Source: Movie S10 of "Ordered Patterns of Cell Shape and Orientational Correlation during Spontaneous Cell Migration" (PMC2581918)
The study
The authors film single Dictyostelium discoideum cells moving without any chemoattractant, in the vegetative (growing) or starved state. They trace the cell outline over time, measure the distance from the centroid to the edge in every direction, and compare wild-type cells with cells in which PI3K and/or PTEN is missing or inhibited.

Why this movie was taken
It is one of the PI3K-inhibition examples. It shows a wild-type cell, starved (6-7 h without nutrients), treated with the PI3K inhibitor LY294002 (100 µM, added at least 30 min before recording). Treated cells were covered with a thin agarose sheet to keep them from detaching. Single panel, grey-scale phase contrast, 20x objective; no fluorescent marker is shown. The methods give one image per second; the file has 500 frames. No clock or scale bar is printed.

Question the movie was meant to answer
How do the outline and position of a starved cell behave over time when PI3K is inhibited and no external cue is given?

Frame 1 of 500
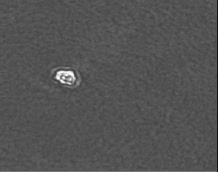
A single Dictyostelium amoeba sits alone under its agarose sheet, compact and about one and a half times as long as wide, with no obvious leading pseudopod or drawn-out tail. Such a cell crawls by polymerising branched actin, through Arp2/3, into pseudopods at its edge, while myosin II contracts the cortex at the sides and rear and substrate adhesions turn shape change into displacement. From other work, PI3K makes PIP3 in membrane patches where actin assembly is often strong, and PTEN removes it elsewhere; these patches can arise spontaneously, without chemoattractant. Starvation for 6-7 h normally brings cells to an elongated, polarised, aggregation-competent state. In other experiments, 100 µM LY294002 removed travelling PIP3 waves from almost all cells, while waves of active Ras recovered in some (PMC6432713). The movie therefore asks whether the remaining machinery, perhaps Ras, TorC2, PLA2 or guanylyl cyclase pathways and the cortex itself, can still organise protrusions and sustain migration.

At this moment the outline is bluntly angular, with low corners that could be small protrusions or retracting remnants. The bright, thick-looking body fits a cell that is fairly rounded, though phase halo blurs its true margin. Weak polarity is consistent with PI3K inhibition, but untreated cells also pass through compact phases, and one frame cannot reveal a front or whether it is moving.

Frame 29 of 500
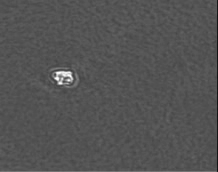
The cell is still able to push out its edge with PI3K inhibited, but it does so weakly and gains little ground. Over about 28 s its narrower end creeps outward and the opposite end draws in slightly, so the body shifts by roughly a tenth of its length. Advance at one end with withdrawal at the other suggests slow crawling, probably from actin assembly at the narrow end and cortical contraction opposite, although neither is labelled.

A blunt knob also builds gradually on the flank near the advancing end, while the cell stays broad and compact. This may be a second small pseudopod, so protrusive activity is not yet confined to a single front. PIP3-independent routes, or residual PI3K activity, could drive both sites. The dark spot that appears inside the advancing tip could be a vacuole or a thin region enclosed by a thicker rim; phase contrast cannot separate these. Half a minute is too short to call this persistent polarity.

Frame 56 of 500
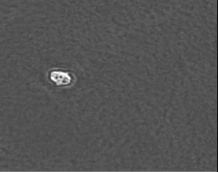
The cell keeps creeping the same way with PI3K inhibited, but it spreads its advancing end rather than extending it into a long pseudopod. The narrow tip becomes a broad, blunt front, mostly about 8-14 s into this interval, and then changes more slowly. The opposite end draws in by a similar small amount, leaving a short point at one corner, perhaps where an adhesion releases late. Net displacement is still small, about a seventh of a body length in 27 s.

The flank knob shrinks to a low bump as the margin beside it fills out. It was therefore a short-lived or absorbed protrusion, not a competing front. Actin assembly probably spreads over a wider stretch of cortex at the front while myosin II pulls in the rear, so weak polarity persists without elongation. The dark spot at the tip fades and rounder ones become clear deeper inside, which could be vacuoles or changes in cell thickness.

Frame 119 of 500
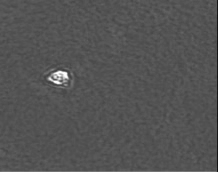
With PI3K inhibited, the cell redraws its outline over about a minute without gaining much ground, so its polarity remains weak. The blunt end that had been advancing tapers into a point and reaches out by roughly a seventh of a body length, mostly in the later half, while the thick body withdraws slightly from the opposite side. The cell becomes a wedge, but barely elongates. The flank knob is absorbed early on.

The supposed rear is not simply contracting. Within the first 10-20 s a thin, dark margin becomes clear beyond the thick body there, and activity then settles into a small thin lobe at one corner. This could be a weak actin-driven lamella or thin cytoplasm still attached as the body pulls away. The pointed end is likewise ambiguous: a narrow pseudopod continuing the old direction, or a tail being shaped by myosin II as the broad side takes over. My earlier front-rear assignment should therefore be held loosely.

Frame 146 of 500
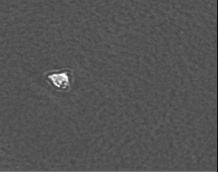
With PI3K inhibited, the cell turns its weak protrusive activity sideways, filling out one flank instead of extending along the axis of its wedge. Over the first 10-14 s the thin corner lobe fills with thicker cytoplasm, but this lasts only a few seconds: from about 18-21 s the lobe is again thin and dark inside a bright rim. The flank beside it then bulges outward, while the opposite side flattens into a slightly concave edge between two sharp corners, and the body shifts sideways by about a tenth of its length. Actin assembly probably pushes the bulging flank while cortical tension draws in the other side between adhesions at the corners, though neither is labelled.

The corner lobe therefore looks more like a slow, unsteady protrusion than cytoplasm left behind, and the pointed end, which tilts but gains no ground, now looks less like a front. The round internal spots lose their shape as dark ones appear in and near the lobe, perhaps vacuoles carried by cytoplasmic flow or areas that have thinned again. PIP3-independent routes or residual PI3K activity could still start protrusions, but their direction is not sustained here.

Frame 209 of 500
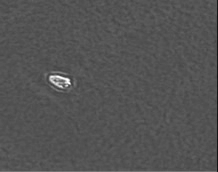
With PI3K inhibited, the cell now changes from a wedge into a smooth, narrow oval, mainly by pulling in one side rather than by extending a strong pseudopod. Over the first 30 s or so the edge between its two sharp corners becomes more concave, while the pointed corner thickens and rounds. The other corner then draws in, most clearly in the last 20 s, and the indented edge becomes slightly convex. This sequence supports the idea of cortex under tension between adhered corners, with myosin II contraction and release of one attachment probably producing the final narrowing.

The cell ends about twice as long as wide but has hardly moved, so an elongated shape here does not yet mean directed migration. The opposite flank mostly holds its position, so its earlier bulge did not become a lasting front. A small, uneven lobe at the end beside it fills with bright material, perhaps cytoplasm entering a weak protrusion, while the other end is smooth and rounded. Either end could still lead.

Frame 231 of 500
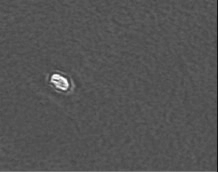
With PI3K inhibited, the cell holds most of its elongated shape without using it to migrate. The small uneven lobe at one end is gone within about 4 s, leaving that end smooth and rounded, so it was a brief protrusion that was withdrawn or absorbed rather than a new front. The cell then stays oval, about 1.8 times as long as wide, and only in the last few seconds does it begin to shorten, to about 1.7 times, while its centre hardly moves.

It has lost roughly a tenth of its length since the start of the interval. Slow drawing-in of the ends suggests that cortical tension, probably from myosin II, acts on ends that are no longer supported by actin assembly or firm adhesion, though neither is labelled. One flank keeps an irregular margin, and near the opposite end it now has a small notch with a faint thin edge beyond it. This could be a new weak lamella or membrane still attached as the thick body pulls in. An elongated shape can therefore last for tens of seconds here without becoming a working front and rear.

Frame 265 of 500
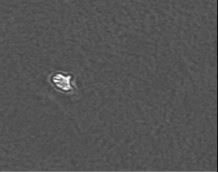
The cell now gives up its elongated shape and starts protruding again with PI3K inhibited, this time from the flank that had been smooth. Both begin together, about 6-9 s into the interval: a small pointed corner appears on that flank while the cell shortens and widens, from about 1.7 times as long as wide to 1.4 by 12 s and nearly round by 26 s. Rounding probably reflects myosin II tension in the cortex, which is not labelled.

The corner persists for more than 20 s and becomes a blunt horn in the last few seconds. Its tip lies beyond the old margin, so it is probably a small pseudopod pushed by local actin assembly rather than just a corner left by retraction. The edge between it and the neighbouring corner turns concave, perhaps because tense cortex spans two attached or protruding points. The opposite notch and its faint edge disappear as that side becomes smooth, so they did not found a lasting lamella. That side also withdraws slightly, and the body shifts toward the horn by only about a seventh of its length. Protrusions can thus still start, through PIP3-independent routes or residual PI3K activity, but the new one has yet to carry the cell forward.

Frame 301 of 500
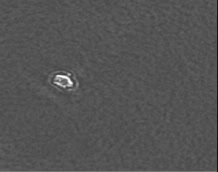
The cell abandons the horn as a possible front and shifts its activity to the neighbouring corner, so with PI3K inhibited its protrusions still compete without one winning. Over the first 12-18 s the horn narrows at its base to a small bead, while the neighbouring corner reaches out as a point by roughly a fifth of the body length. The point then stops, draws back a little and broadens into a blunt end, and the concave edge between the two becomes convex. The cell's centre hardly moves.

The bead stays near the old horn tip and shrinks as a dark gap opens between it and the thick body. It is probably an adherent tip from which cytoplasm drained as the cortex contracted, still held by a thin tether that the phase halo could hide; a shed fragment is also possible. Cytoplasm squeezed from the horn may have helped fill the corner, alongside local actin assembly.

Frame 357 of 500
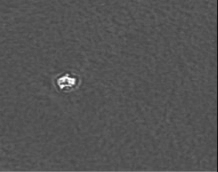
With PI3K inhibited, the cell shortens again and pulls up its long end, moving its body only about an eighth of its length in 56 s. The bead persists for about 10 s, then vanishes as the thick margin swells toward it, so reabsorption of a tethered tip now seems likelier than shedding of a fragment. From about 37 s a small knob stands clearly close to the same site, either a new protrusion or an adhesion that still holds the edge.

On the opposite flank, a faint bright edge already present at the start spreads over the first 10-18 s into a thin lobe, and the thick body beside it becomes an indented arc that persists. This is probably a weak lamella or flattened cytoplasm left between attached corners, although phase halo hides its true edge. A pressure-driven bleb is another possibility, since blebs are common in Dictyostelium squeezed under agarose, but those expand abruptly (PMC7007555) and this lobe grew slowly. The far end also thins from about 20 s, leaving a grey margin for a while, and draws in mostly during the second half, probably through myosin II contraction and loss of adhesion. Activity at several sites leaves the cell angular and compact, still without a dominant front.

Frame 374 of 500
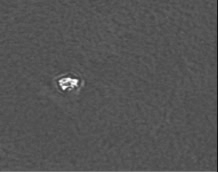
With PI3K inhibited, the cell gives up the knob on one flank and puts more of its thick cytoplasm into the opposite side and one end, which shifts the body by about a tenth of its length in 17 s. The knob dwindles in place to a faint bead as the thick margin beside it draws back, and it is gone by the end. That favours an attachment point left by retraction over a new protrusion, with myosin II contraction probably pulling it in.

On the opposite flank, the thin lobe persists while a bright spot inside it grows and nears the thick body. This suggests that cytoplasm is entering a weak protrusion, although a change in thickness or a vesicle could look similar. The neighbouring end also creeps outward and becomes ragged. A faint, broad patch strengthens beyond it, perhaps a very thin lamella, but phase halo could also produce it. A front may be forming here, though too briefly to show persistence.

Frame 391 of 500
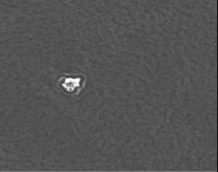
With PI3K inhibited, the cell moves thick cytoplasm into the thin flank lobe and toward the ragged end, shifting its body by about a sixth of its length in 17 s. The lobe fills steadily: the bright spot inside it merges with the thick body over about the first 10 s, and in the last 3-4 s the whole lobe becomes a rounded bulge enclosing a small dark spot, perhaps a vacuole or an unfilled gap. This supports a weak protrusion that cytoplasm enters after its rim has formed, as the earlier corner lobe briefly did, probably driven by cortical contraction elsewhere as well as local actin assembly.

At the opposite end, the thick body draws back over the last 6-8 s, leaving a thin, dark lobe with a faint rim. That rim lies close to the old margin, so it is more likely flattened cytoplasm still attached than a new pseudopod. The faint band beyond the ragged end persists and advances slightly with the body, which fits either a thin lamella or phase halo. This bias is the steadiest for some time, but still slow.

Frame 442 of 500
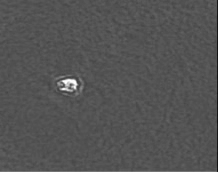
With PI3K inhibited, the cell reverses the bias I called steady and shifts its cytoplasm into the thin lobe at the opposite end. Over the first 17 s or so, thick cytoplasm reaches along one side of this lobe as a narrow arm, while the bulge on the flank begins to shrink; by about 26 s it has largely flattened. The lobe's rim then thickens until, in the last 10-17 s, it nearly encloses a round dark spot, which could be a vacuole or a thin area not yet filled.

I had taken this lobe for cytoplasm left behind, but its filling and slight advance make a weak protrusion likelier. Myosin II contraction of the flank and ragged end, which rounds and draws back late, probably helps push cytoplasm in alongside local actin assembly. The faint band beyond that end retreats with it, favouring phase halo over a lamella. The outline moves only about a tenth of its length in 51 s.

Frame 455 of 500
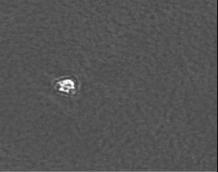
With PI3K inhibited, the cell now follows its filling lobe with a short, quicker step, moving its thick body about a seventh of its length that way in 13 s. Little changes for the first 4 s. The opposite end then draws back and rounds, while the lobe's outer rim edges forward and thins around its dark spot. A thin, extending rim fits local actin assembly advancing ahead of thick cytoplasm, with myosin II contraction at the other end probably pushing the contents forward; neither is labelled. The dark spots deeper inside also shift toward the lobe, consistent with cytoplasmic flow.

From about 7 s, thick cytoplasm leaves one corner of the retracting end, where a small grey lobe with a faint rim remains close to the old margin. This is probably flattened cytoplasm still held by adhesion, but similar lobes filled later, so a weak new protrusion is possible. Front and rear are briefly coordinated, though not yet persistently.

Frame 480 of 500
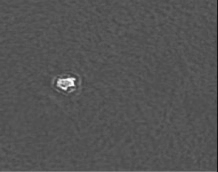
With PI3K inhibited, the cell finishes filling its advancing lobe but does not extend it, so the short step stalls. Thick cytoplasm closes over the lobe's dark spot within about 6-9 s and reaches roughly the lobe's old limit, then that blunt end gives back about a tenth of a body length by the end of the interval. The spot was therefore more likely a thin area not yet filled than a vacuole. Cytoplasm moving in without fresh rim extension suggests that actin assembly there has weakened, although it is unlabelled.

From about 12-15 s, a small point grows from the other corner of the retracting end and gains roughly a sixth of a body length, mostly within about 6 s; it is probably a new weak pseudopod. The grey lobe beside it persists, but its rim thickens as the body draws away, leaving a dark gap. It could be adherent cytoplasm or another lobe starting to fill. The body drifts sideways by roughly a tenth of its length, so the brief front-rear coordination has again broken into competing sites.

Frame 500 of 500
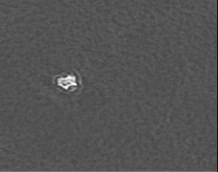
With PI3K inhibited, the cell turns the small point at its formerly retracting end into a broad, blunt protrusion, so activity has switched ends again. The point thickens over the first 10-13 s, then bulges toward the adjoining flank in the last 3-7 s. This supports a weak pseudopod that cytoplasm fills after local actin assembly starts it. Late on, the corner beside the grey lobe also sharpens and reaches outward, while the lobe itself stays unfilled and its rim draws in slightly, making adherent, flattened cytoplasm the likelier reading. The opposite end hardly moves, so the cell spreads at one end more than it travels.

Over the 500 s, this cell kept starting protrusions, but none led for long. PIP3-independent routes or residual PI3K activity can apparently drive them, while sustained polarity is what seems missing. Whether LY294002 causes that needs untreated cells, since the drug has other targets and the agarose may also matter.

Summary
A crawling Dictyostelium cell combines actin-driven protrusion, myosin II contraction and adhesion turnover; PIP3 made by PI3K normally favours protrusion. None of these was labelled, so their roles here are inferred. With PI3K inhibited, this starved cell kept starting protrusions but never kept one front. It crept slowly one way until about 56 s, became a wedge by 119 s and bulged sideways by 146 s. By 209 s it had narrowed to an oval about twice as long as wide, held most of that shape past 231 s, then rounded up by about 243-257 s without travelling. A horn grew by 265 s, was abandoned by 301 s and left a bead that was probably reabsorbed soon afterwards. Activity moved to one flank and the neighbouring end by 391 s, then reversed into the opposite lobe. A coordinated step of about a seventh of its length came at 442-455 s, among its fastest, and stalled by 480 s; by 500 s activity had switched ends again. Protrusion survived, while sustained polarity did not.

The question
The movie answers it for this cell. The outline changes continually between angular, wedge, oval and many-cornered forms (frames 1, 146, 209, 301, 391, 500), usually 1.3-1.7 times as long as wide, without a lasting long axis or front. Its position wanders slowly: the body lies to one side at frame 146 and about 0.6 body length back the other way at frame 391, yet ends only about 0.3 body length from where it began. Frames 442-480 show front-rear coordination appearing and failing.

The same paper's companion movies give a comparison. Three untreated starved cells stretched to about three times as long as wide or more and travelled roughly 3-7 of their own lengths in 300 s, against a quarter of a length here. A starved pi3k1/2-null cell stayed within about half a length of its start over 500 s, and a treated growing cell moved even less. This makes loss of PI3K signalling a plausible cause of the stalling, beyond an off-target effect of LY294002. It is not proof: these are single selected cells, and the agarose sheet may contribute. Elsewhere, pi3k1/2-null cells starved for 5 h made new and splitting pseudopods much like wild type (PMC2668753), so the defect may depend on conditions.

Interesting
First, thin lobes appeared or persisted before thick cytoplasm filled them (119-209, 357-391 and 391-464 s); the first filled briefly, thinned again and refilled later. Rim extension and cytoplasmic inflow may be separate steps, the second perhaps driven by contraction elsewhere. The sequence is fairly certain, the mechanism is not. Some lobes could be blebs, which Dictyostelium uses when compressed under agarose; those are rounded, expand abruptly and leave an actin scar behind (PMC7007555), whereas most lobes here grew slowly. Filming LimE-GFP and myosin II by TIRF, with or without blebbistatin, would test it.

Second, concave edges formed between sharp corners (146-209 s), and a bead stayed behind as the horn withdrew (301 s). Slow adhesion release may hold the cell in place. I am moderately confident, since phase halo hides tethers. Interference reflection and traction force microscopy would show attachment and pull.

Third, the cell elongated by drawing in its side, stayed oval for about half a minute, then rounded up without migrating (209-257 s). Elongation may therefore be separable from polarity. The event is clear, but was seen once. Outline tracking in many treated, untreated and PI3K-null cells under the same agarose, with a PIP3 reporter and a myosin II marker, would test it.

